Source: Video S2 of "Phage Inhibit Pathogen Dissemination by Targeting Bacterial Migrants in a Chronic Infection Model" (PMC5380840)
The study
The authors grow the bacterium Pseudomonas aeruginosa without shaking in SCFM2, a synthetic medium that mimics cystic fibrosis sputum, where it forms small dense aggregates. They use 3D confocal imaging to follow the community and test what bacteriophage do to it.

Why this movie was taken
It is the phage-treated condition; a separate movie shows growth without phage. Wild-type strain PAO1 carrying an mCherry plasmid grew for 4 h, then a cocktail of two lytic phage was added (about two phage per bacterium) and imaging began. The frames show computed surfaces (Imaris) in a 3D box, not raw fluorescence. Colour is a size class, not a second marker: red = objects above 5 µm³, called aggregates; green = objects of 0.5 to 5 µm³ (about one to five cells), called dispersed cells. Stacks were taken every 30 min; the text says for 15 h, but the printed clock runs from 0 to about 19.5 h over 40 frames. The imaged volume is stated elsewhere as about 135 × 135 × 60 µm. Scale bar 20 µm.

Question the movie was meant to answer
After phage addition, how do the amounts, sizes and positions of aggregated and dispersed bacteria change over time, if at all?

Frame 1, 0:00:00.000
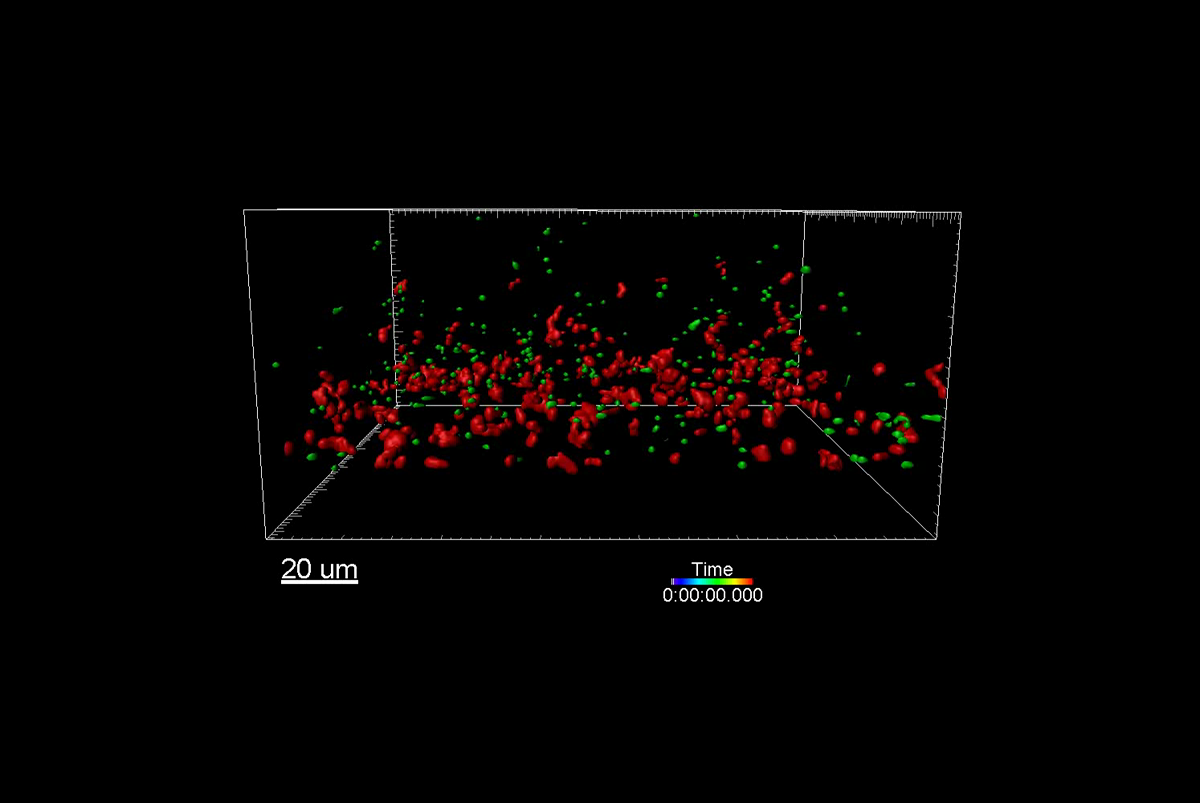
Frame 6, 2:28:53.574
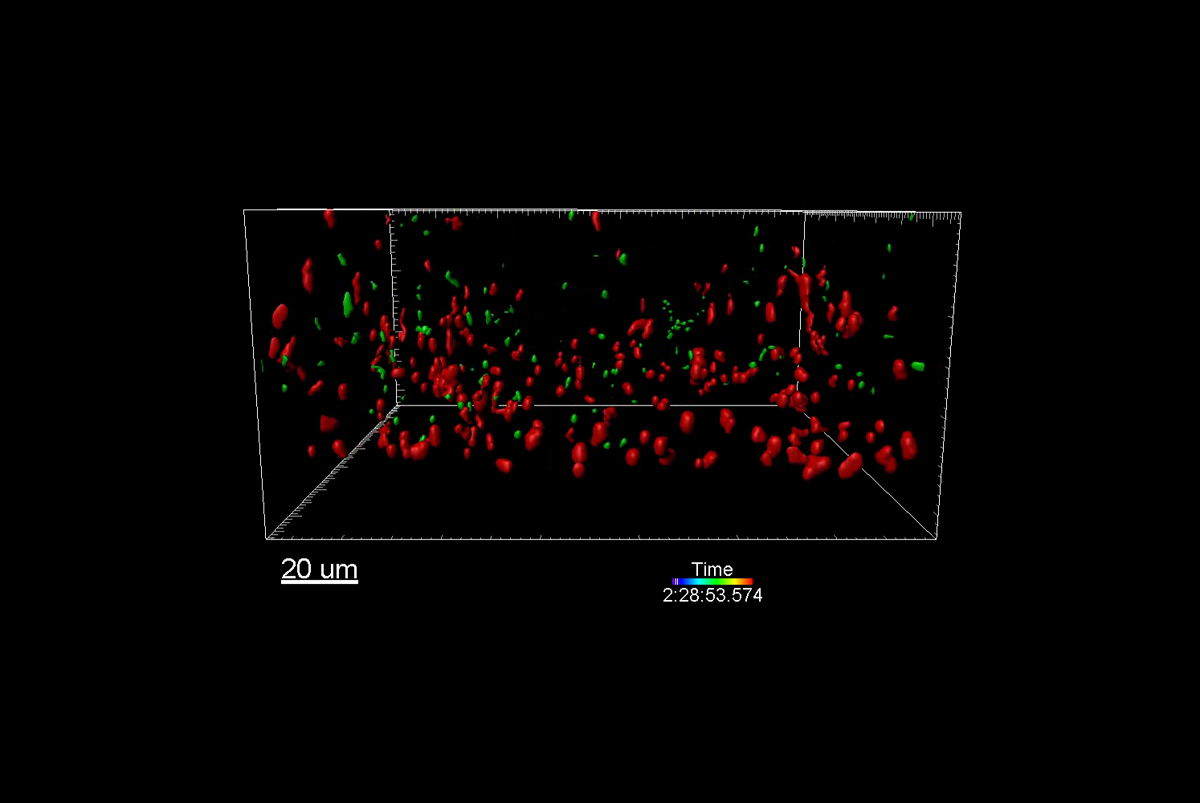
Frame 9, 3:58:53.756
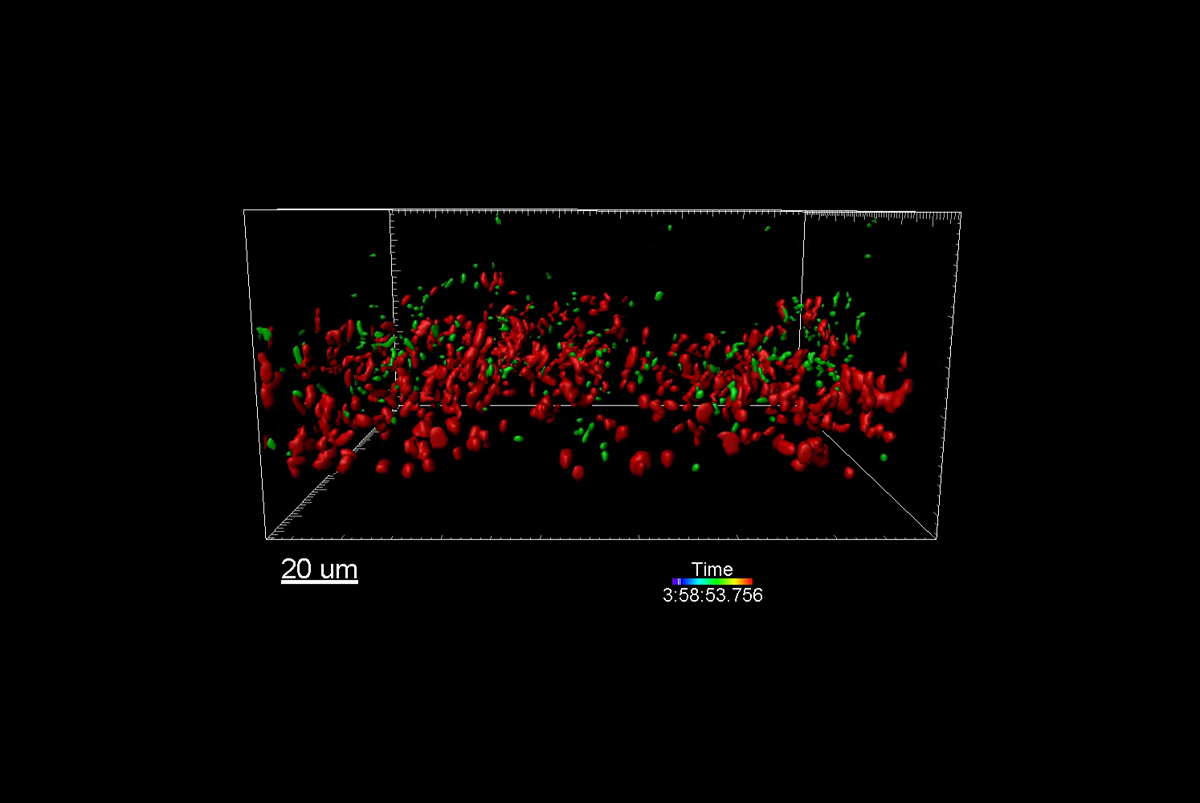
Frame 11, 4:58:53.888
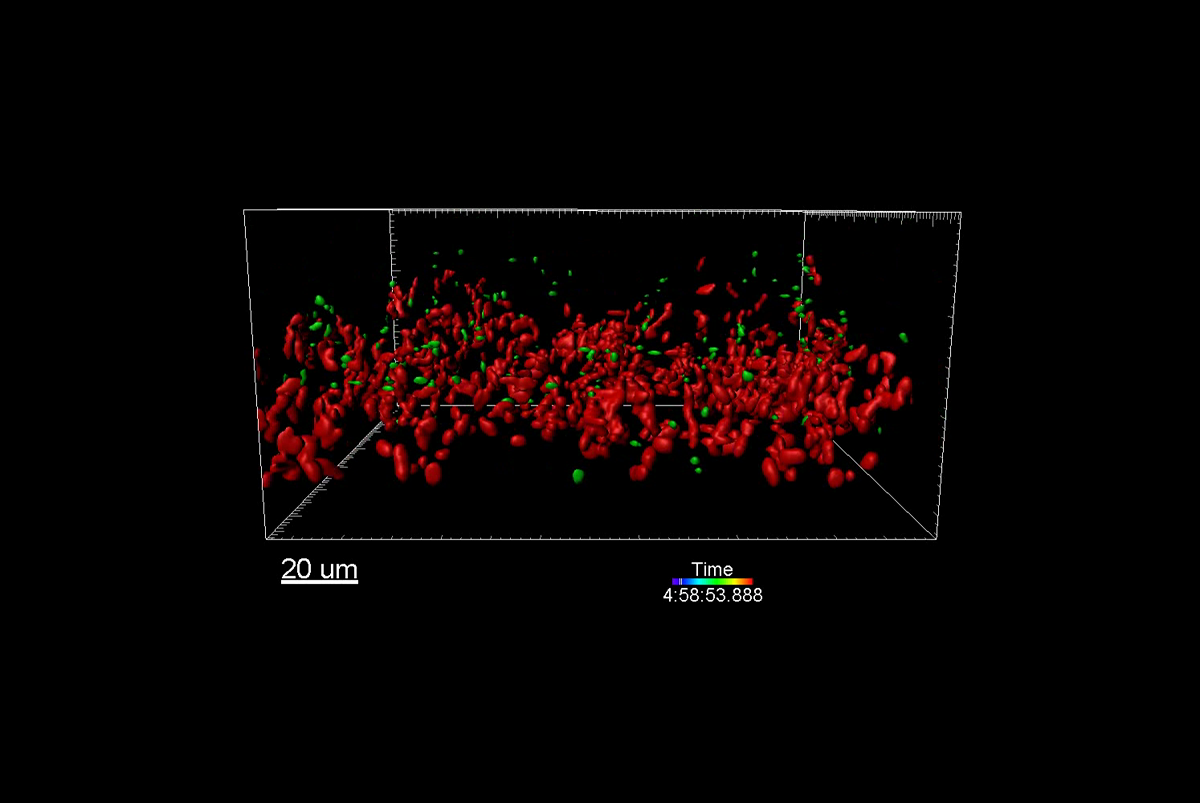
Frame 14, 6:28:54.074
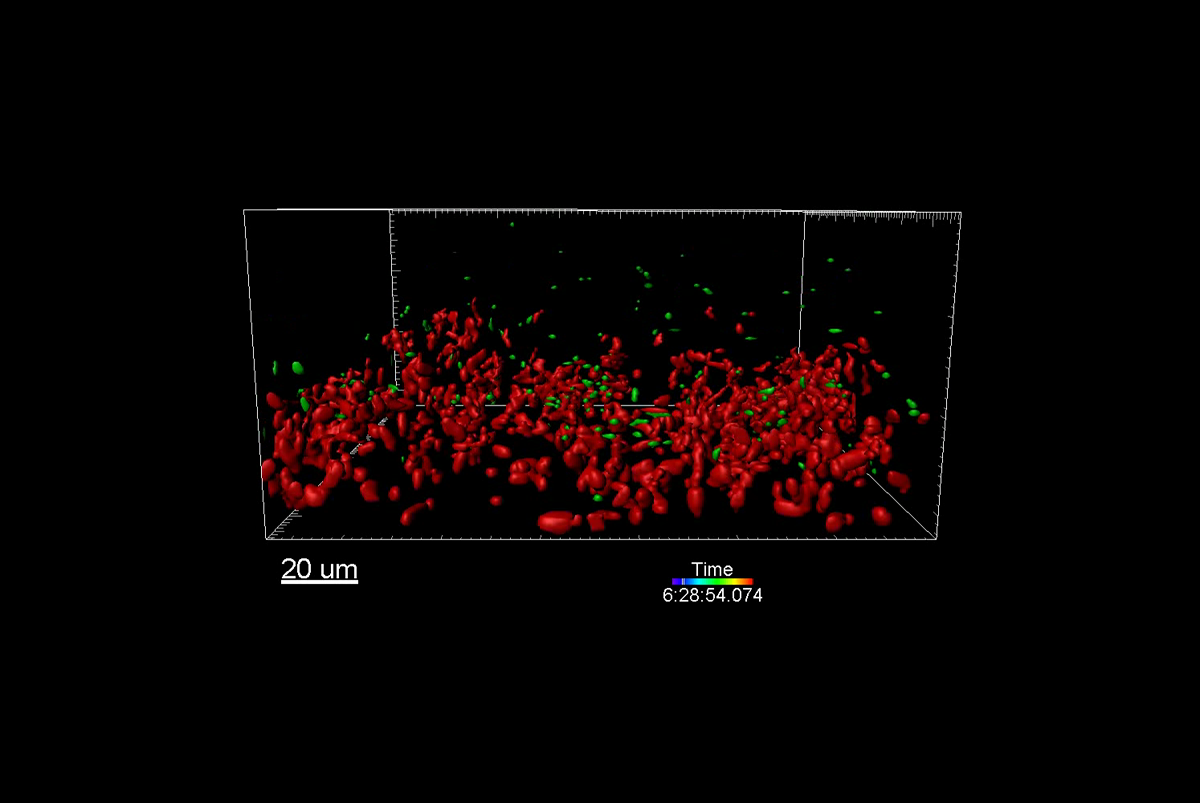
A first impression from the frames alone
A fixed floor clump fails to grow and later drops into the dispersed size class. Seen: an object stays at nearly the same base position from 0.5 h to 6 h. It is classed as an aggregate through 4 h, and an object at the same place is classed as dispersed from 5 h to 6 h, looking slightly smaller. Over this time the suspended band above gains much biomass. Established: dividing P. aeruginosa should enlarge a clump several-fold over hours in rich medium. Inference: this clump is not growing and may be slowly losing cells or mCherry, so infection, damage or dormancy is possible. It also shows that an object can enter the dispersed class by shrinking, without any cell swimming free. Identity across the class change is inferred from position.

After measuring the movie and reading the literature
One tiny floor clump shrinks past size cutoff
One very small bacterial object near the floor of the phage-treated sample stays put, gets smaller rather than bigger over about five and a half hours, and is relabelled from "aggregate" to "dispersed" at a size where the two labels overlap; whether phage caused the shrinkage cannot be told from this movie.

What cannot be tested comes first: these are rendered surfaces, so there is no raw volume, intensity, phage label or viability signal. What follows concerns one object in one phage-treated movie.

The object is there. Low and left of centre, it keeps its sideways position to within 3 pixels in all 9 frames where it stands alone between 0.5 and 6 h. A linker that tolerates stack shifts joins all nine, while shuffled positions give almost no chains. Its projected area falls from 198 to 122 pixels while red, is 122 pixels in the first green frame, then 84-86. For three frames it overlaps another object and cannot be measured. It is lost when the stack's lower edge jumps at 6.5 h.

The colour change itself means little. Colour is a 5 µm³ volume cutoff on thresholded, split surfaces, and the object changed colour with no change in projected area, at a size where both colours occur. My rough volume range brackets the cutoff. The slower loss of area is more than flicker. Bleaching, focus, thresholding, loss of a cell or two, or phage damage would each do it.

Is it phage? The evidence is mixed. Slow gain occurs without phage: one untreated clump grew only about 1.5 times in area over 5 h, against a 1.3 h population doubling time in Fig. S3, and the untreated field's red projected area was flat for 5.5 h before rising more than five-fold. Fig. 3 shows no phage effect on biomass or mean aggregate volume at 3 h. Against my reading, the only floor objects trackable for five or more frames split by condition: 3 of 3 ended smaller with phage (0.43, 0.85, 0.62) and 2 of 2 ended larger without (2.55, 1.43). Five objects in two movies, over unequal time windows, cannot settle this, but I raise phage damage to 20% for it.

The paper plots averages and sums, follows no single object, and draws small objects as migrants. Its volume-only definition implies that shrinking objects join the dispersed class; this object is a likely example, adding at most 5 µm³. The nearest outside result I opened is uneven, depth-limited growth of P. aeruginosa in alginate.

I hold at about 60% that a non-growing, cutoff-sized object crossed an arbitrary threshold for reasons not specific to phage. What remains new is a small caveat about classification. Raw stacks, with volume and intensity for every floor object in both conditions, would decide.

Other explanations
1) Loss of cells or mCherry through phage infection or lysis: 20%. For: 3 of 3 trackable floor objects shrink with phage and 2 of 2 grow without; Fig. S5c shows far fewer viable cells at 18 h with phage. Against: n is tiny; no label; total red area rises in the same movie at the same hours; Fig. 3 shows no phage effect on biomass or mean aggregate volume at 3 h. 2) A part splits off in frames 6-9: 8%. For: touching lobes and a separate neighbour at (565, 457) in frame 9. Against: 134 px before and 135 px after. 3) Different objects in turn on one spot: 5%. Against: shuffle result 0.025 chains per run. 4) Dormant or oxygen/nutrient-limited cells as sole cause: 7%. For: uneven growth with depth is known in gel (PMC5818519). Against: not measured here.

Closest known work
Nearest: PMC5380840 (source; opened): same movie and cutoff, population averages only. PMC5818519 (opened in passages): P. aeruginosa microcolonies in alginate are smaller with depth because oxygen/nitrate run short; same kind of uneven growth, but no phage, 24-48 h, no single clump followed. PMC11784459 (opened in passages): same SCFM2 imaging and 5 um3 cutoff; genetics, no phage. PMC5040109 (opened in passages): slow, uneven growth in CF sputum, measured on S. aureus and A. xylosoxidans. Abstract only: PMC5515263, PMC10761892. LEFT AS NEW: one tracked object that very probably enters the dispersed class by shrinking in place; a caveat to a classification, not a mechanism.

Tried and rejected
Simple linking of all floor objects: 57 links in 267 objects against 28.7 by chance (phage), 19 of 176 against 9.2 (untreated); too close to chance to give a rate. Among those links red-to-green was no more common than green-to-red (4 against 9 phage; 2 against 8 untreated), though about half are chance and the list includes links between objects of very different size. Linking with shift and size limits: 3 and 2 chains; far above shuffled data but too few, and the untreated window was longer (20 against 13 frames). Whole-field drift voting was too weak from frame 9 on. Control floor counts in a check include overlay text and are discarded; control totals were recomputed without it. Projected area hides biomass by overlap, so totals are rough. A candidate at x about 637 was not continuous. The untreated clump was first picked by eye, then recovered by the linker.

